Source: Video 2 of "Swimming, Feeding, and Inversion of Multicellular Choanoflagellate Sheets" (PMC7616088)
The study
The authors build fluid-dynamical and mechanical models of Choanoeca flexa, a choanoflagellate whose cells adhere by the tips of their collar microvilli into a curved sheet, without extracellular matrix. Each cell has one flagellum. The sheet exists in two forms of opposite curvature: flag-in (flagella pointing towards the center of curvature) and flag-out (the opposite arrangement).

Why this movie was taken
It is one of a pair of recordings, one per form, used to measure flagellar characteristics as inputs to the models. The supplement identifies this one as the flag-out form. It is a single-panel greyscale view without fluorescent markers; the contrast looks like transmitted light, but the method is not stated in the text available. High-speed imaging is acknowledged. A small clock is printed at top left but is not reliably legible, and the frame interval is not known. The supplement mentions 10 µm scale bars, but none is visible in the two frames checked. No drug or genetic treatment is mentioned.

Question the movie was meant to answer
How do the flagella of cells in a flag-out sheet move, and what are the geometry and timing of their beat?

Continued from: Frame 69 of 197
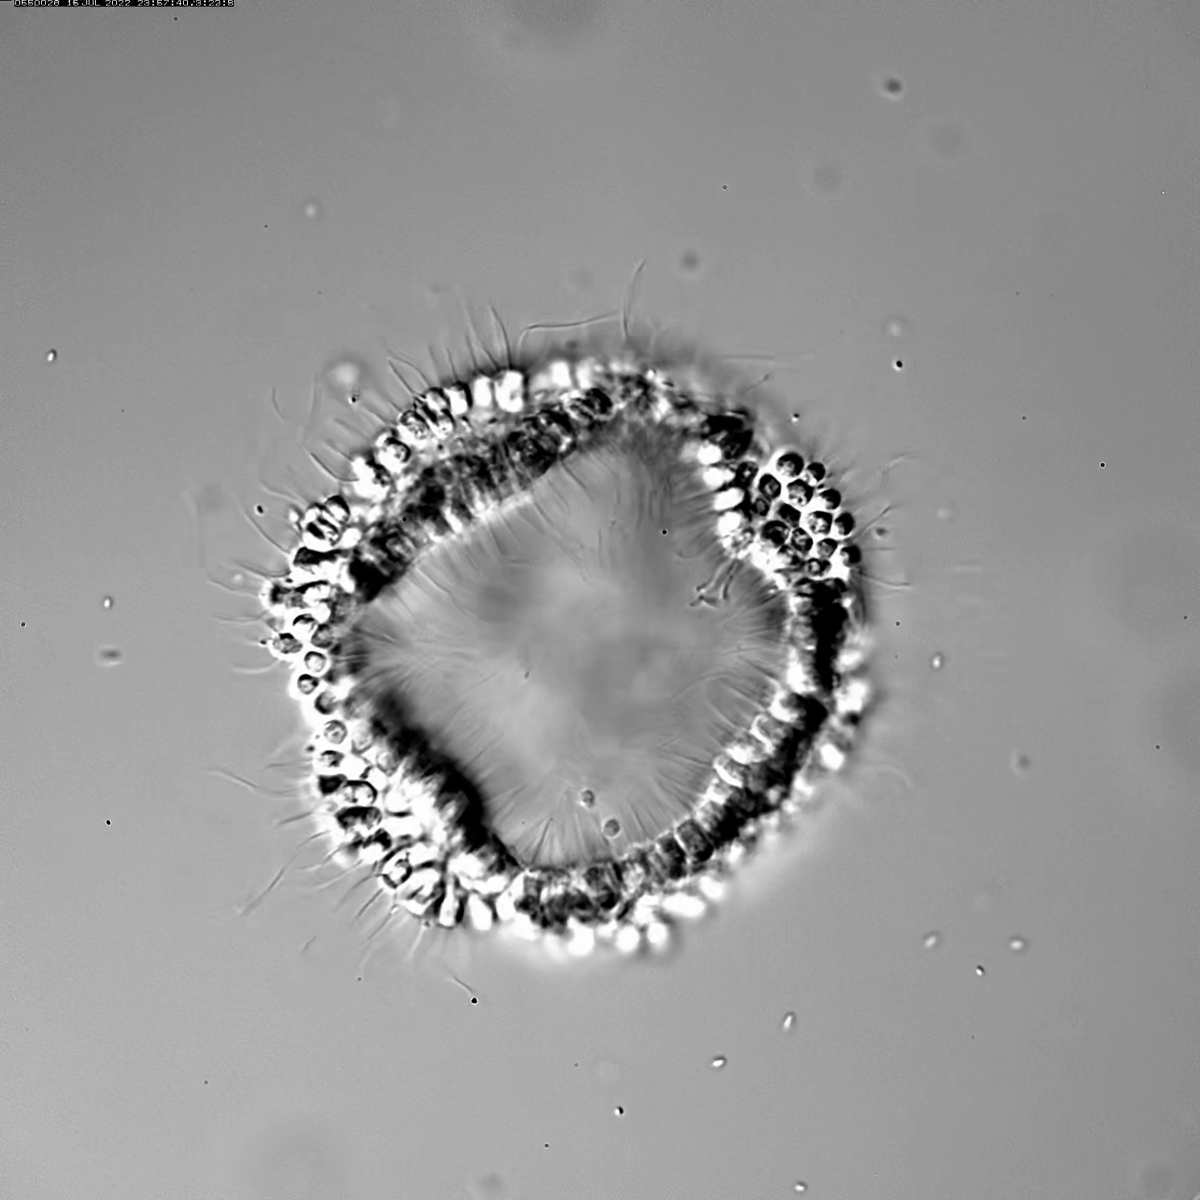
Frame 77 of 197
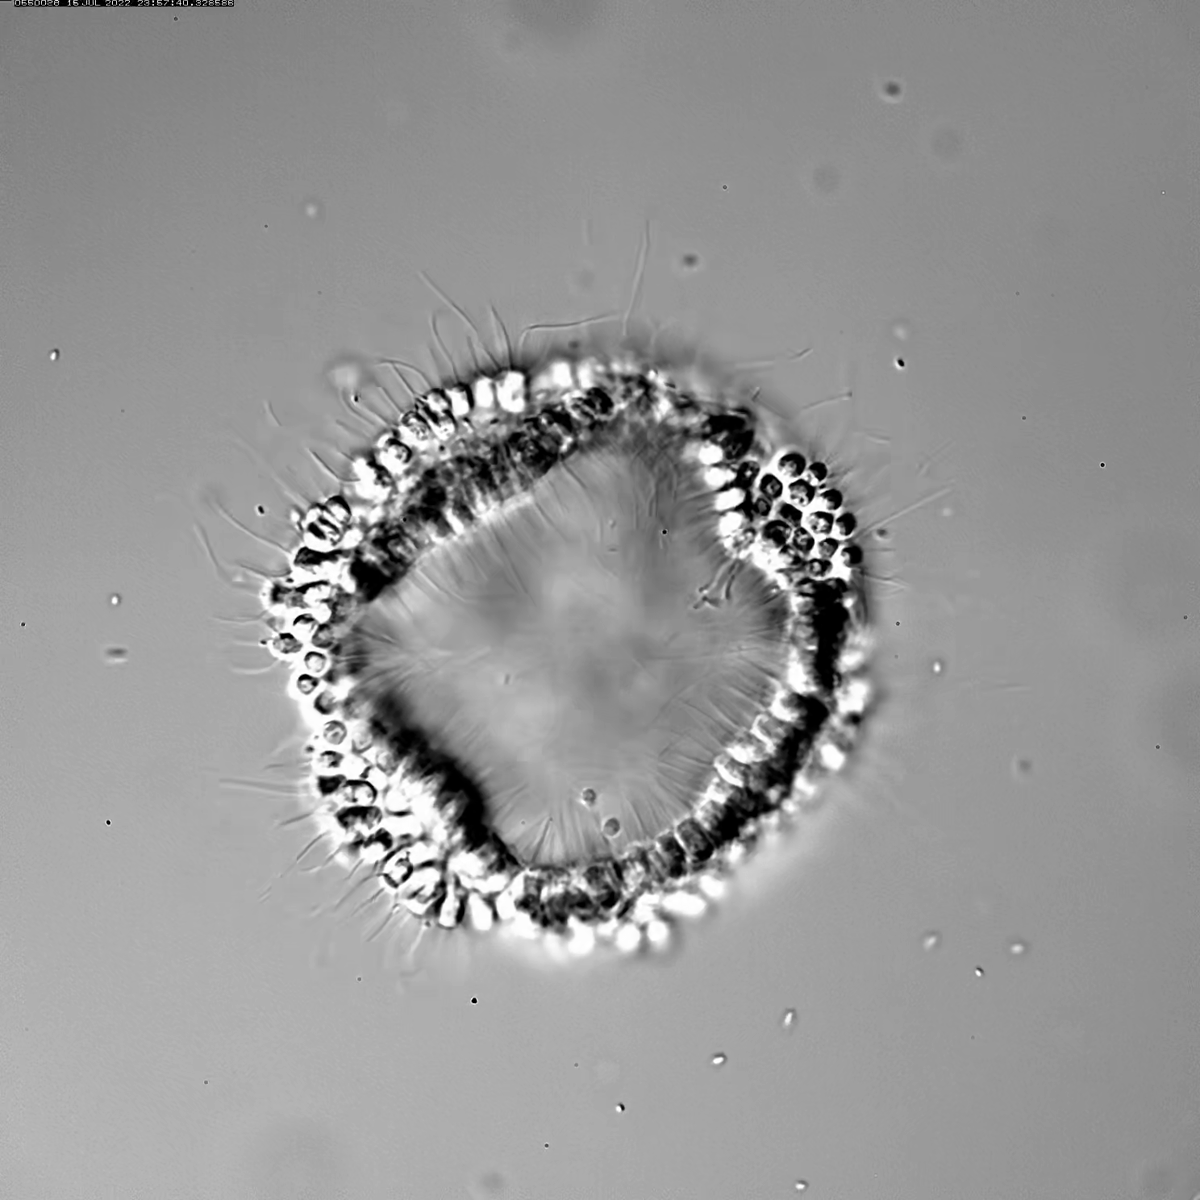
The flagella carry on through their beats, each at its own phase, over about 16 ms by the clock, while the sheet's curvature and cell contacts hold. On the upper rim, a flagellum that curled over has straightened outward, and a nearby one now reaches well beyond its neighbours. Others on the side opposite the end-on patch, and on the patch itself, are newly extended. The flagellum lying along the rim again barely moves.

Particles opposite the patch keep creeping inward and those below the colony rise slightly. Beside the patch two shift outward, but only by about a tenth of a cell width, and others slip along that flank. Such small reversals fit the to-and-fro flow of single strokes, so they do not show a steady outflow; swimming bacteria could also contribute.

In the cavity, the tiny body moves back from the centre by about three quarters of a cell width, gradually this time. This reversal fits a body pushed or carried by inward flagella better than steady flow, but swimming remains possible.

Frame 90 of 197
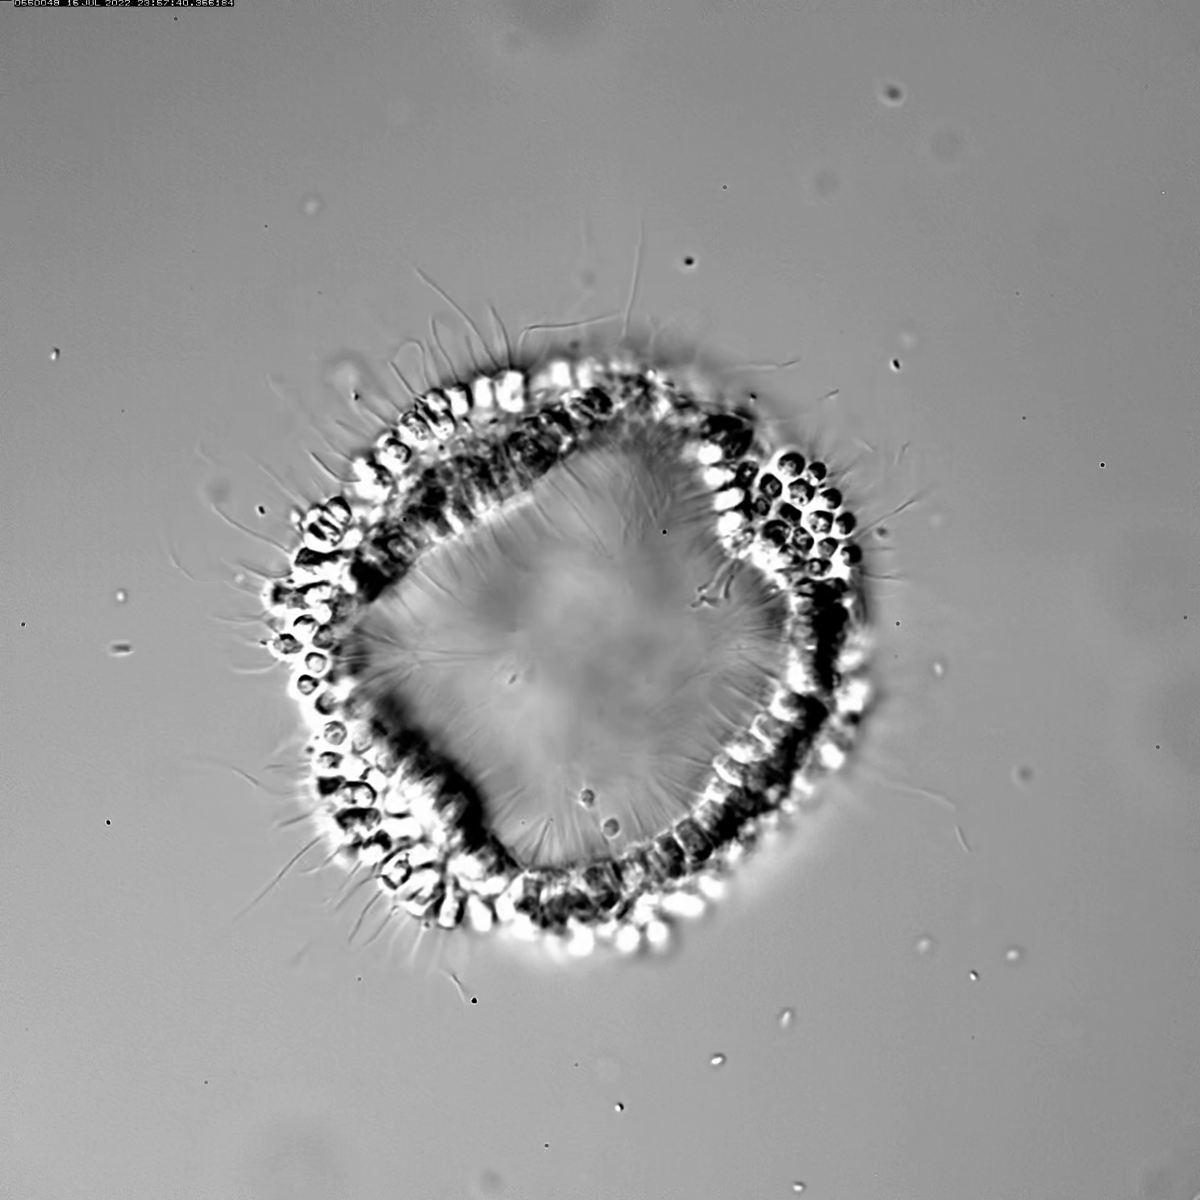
The outer flagella bend in three dimensions and out of step, over about 27 ms by the clock, on a sheet whose curvature and cell contacts hold. On the flank below the end-on patch, a long flagellum now shows as two separate lengths, probably because its wave carries the middle through the focal plane. One upper-rim flagellum curls into an arch, another below the colony comes into view, and one on the opposite lower flank extends farther. The flagellum lying along the rim is again unchanged, and a short curved one just beside its base also holds still, so near-stillness may not be unique to one cell.

Particles opposite the patch keep rising inward. Above the patch one slides down and around toward it without closing in, another approaches, and several on the far lower side slip past in the same rotational sense. The water therefore seems to circle the colony as well as being drawn in, which flagella tilted to one side on a colony that cannot turn would produce. In the cavity, the tiny body tilts with little net travel, while the two rounded particles stay at the collars, consistent with retention.

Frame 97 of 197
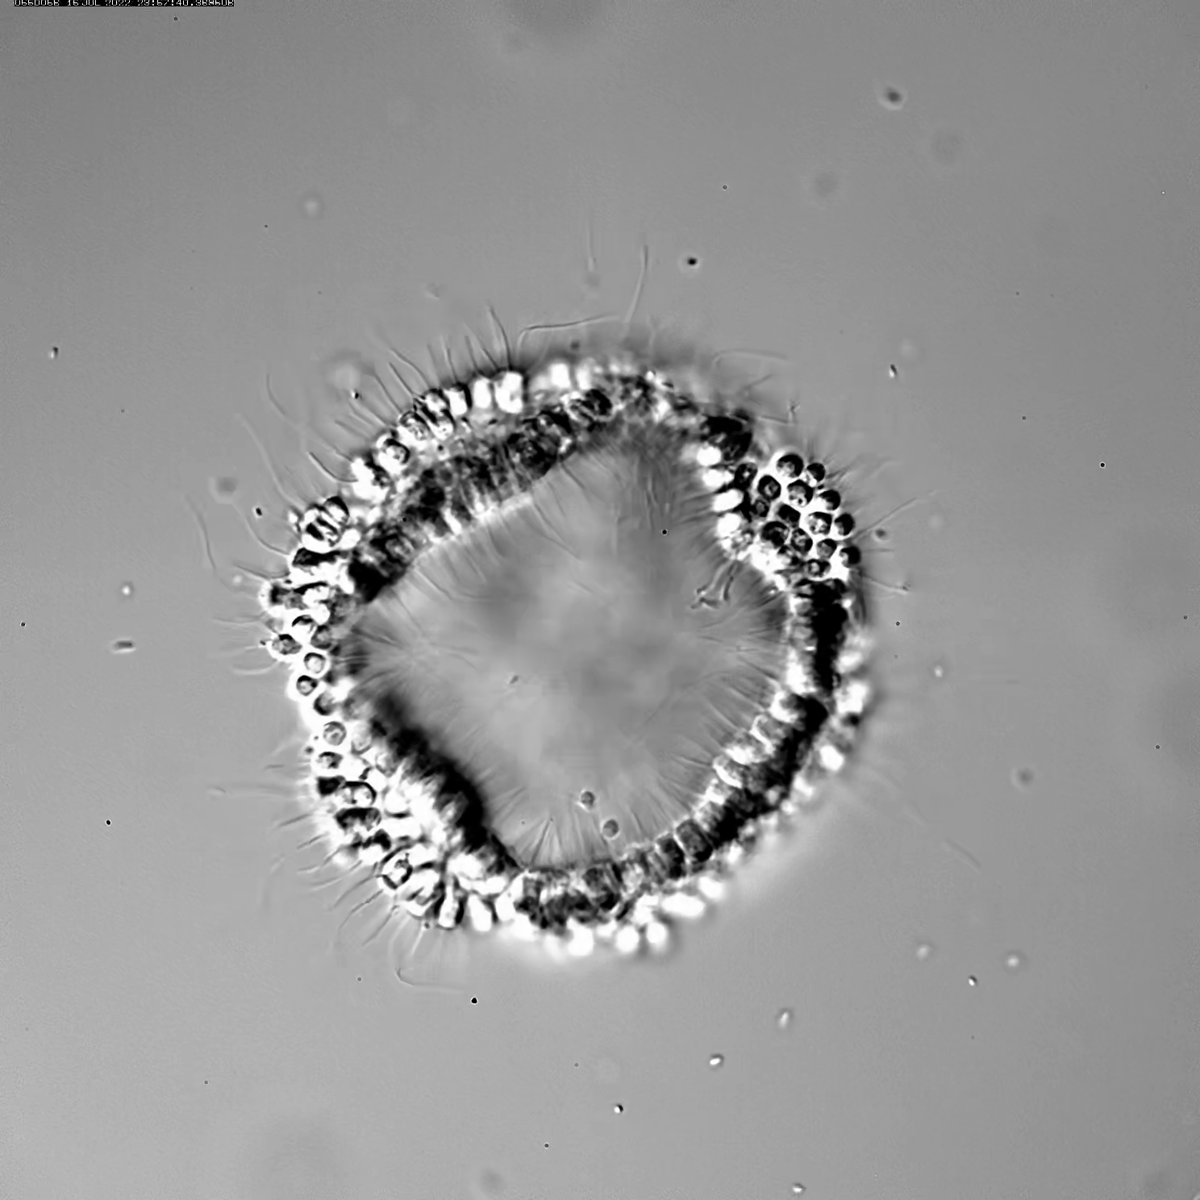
The outer flagella reach new points in their beats over about 14 ms by the clock, while the collar-linked sheet keeps its curvature and cell contacts. On the upper rim, the arched flagellum has unrolled and shorter, straighter ones stand in its place. Below the colony, one flagellum now bends sharply, its outer length almost parallel to the sheet, as expected when dynein-driven sliding concentrates curvature in one part of the axoneme. On the flank below the end-on patch, the broken-looking flagellum fades to a faint distal trace, supporting movement through the focal plane. The flagellum lying along the rim still holds its shape, so it is probably stalled.

Particles opposite the patch continue inward, and one above the patch approaches. Several below the colony now shift slightly away, so flow there may oscillate with the strokes, though swimming could contribute. In the cavity, the tiny body reorients with little travel, while the rounded particles stay beside the collars.

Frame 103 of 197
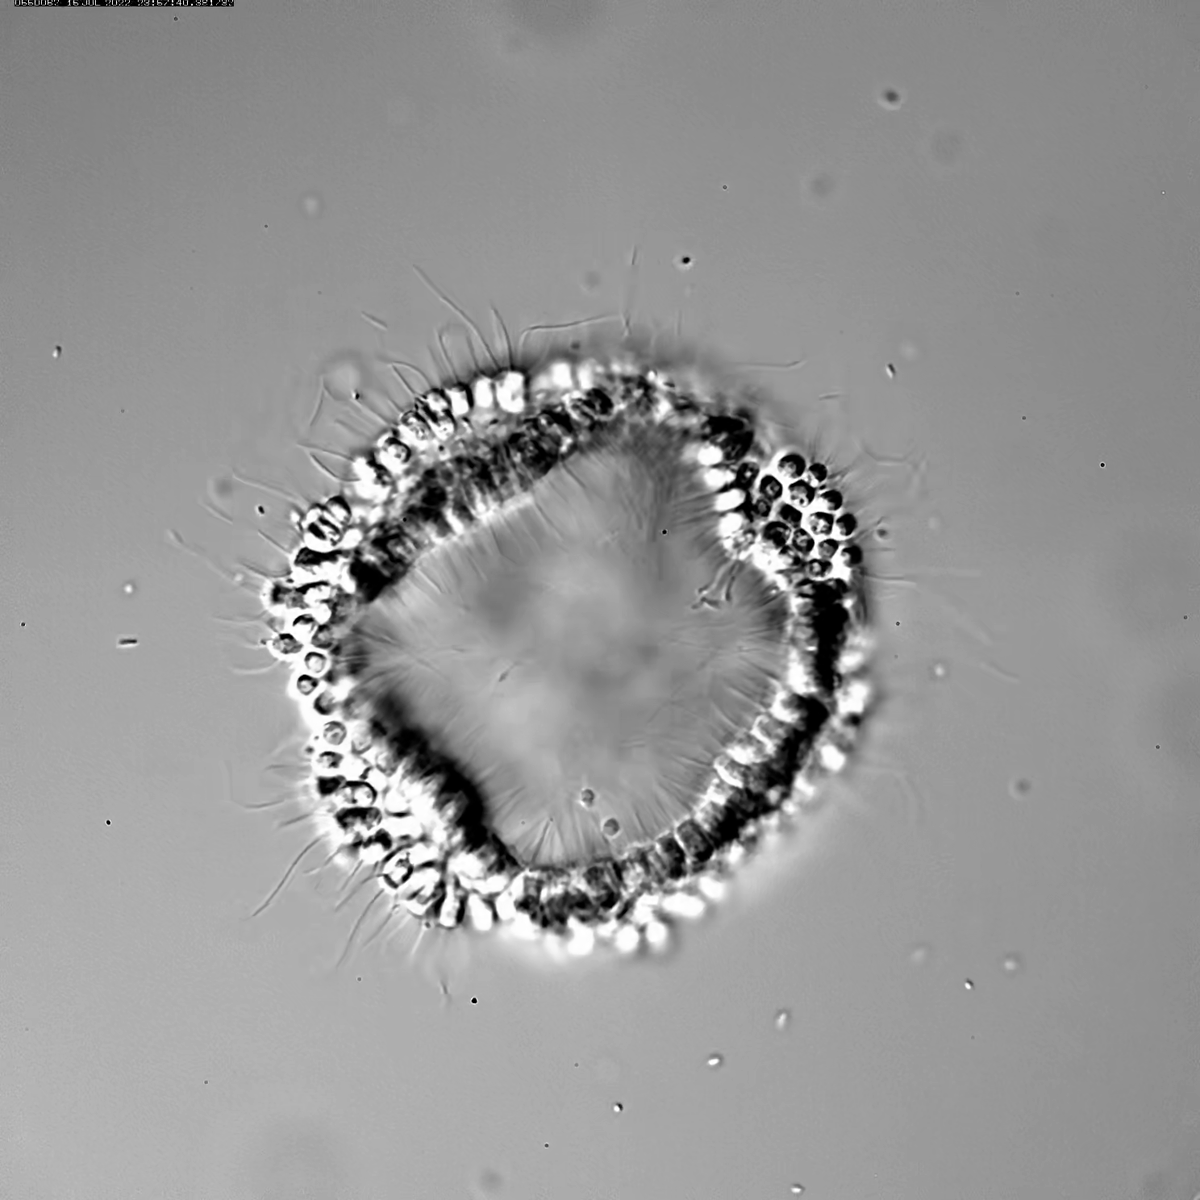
The outer flagella pass on to new phases over about 12 ms by the clock. Below the colony the sharp bend is gone, leaving only a short visible length. The curvature may have travelled off the tip, or the wave may have carried the distal part out of focus. A nearby flagellum on that lower flank now reaches outward almost straight, a previously drooping one on the flank opposite the end-on patch points outward, and long filaments appear just below the patch. These changes remain uncoordinated between neighbours. The flagellum lying along the upper rim is again unchanged.

Particles opposite the patch still drift inward, and a rod-shaped one turns as it goes, so it could be a bacterium. The particle above the colony slides along the rim, while those on the far lower side move mostly sideways, keeping the flow locally mixed.

In the cavity, the tiny body moves gradually about half a cell width toward the nearest wall and looks longer, probably by tilting. Curvature and cell neighbours hold, with no sign of inversion.

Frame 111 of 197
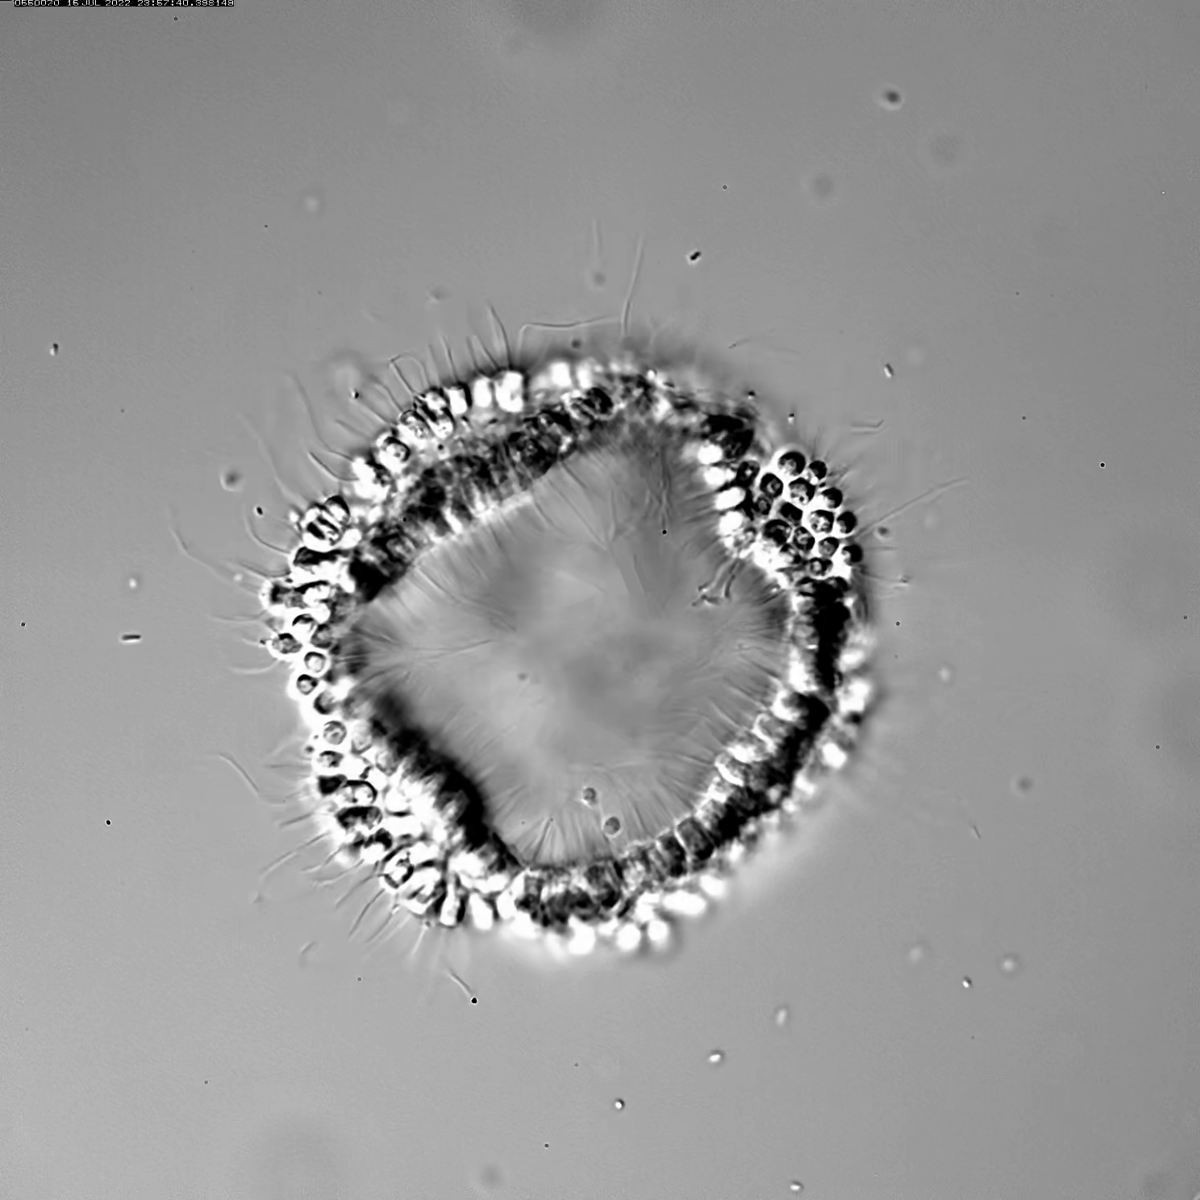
Inward-facing flagella become more visible in this interval of about 16 ms, probably because their waves pass through the focal plane. Long fine filaments emerge beyond the collar fringe, from the wall nearest the upper rim and from the side opposite the end-on patch. The tiny cavity body stays almost still at first, then moves nearly one cell width toward the centre as filaments extend nearby. It has swung this way about every 50 ms so far, which fits repeated pushes from a beating flagellum better than steady flow, though contact cannot be resolved. It also looks rounder, probably from tilting.

Outside, the flagella remain out of step. Beside the patch, a nearly straight flagellum stands where curved lengths were seen, while the long filaments below the patch largely leave view. The flagellum lying along the upper rim holds its posture until the last few milliseconds, when a sharper bend begins to form near its base, the first sign that it is active.

Particles below the colony now rise very slightly toward it, while one below the patch moves outward, so pumping remains local and variable. Cell contacts and curvature hold.

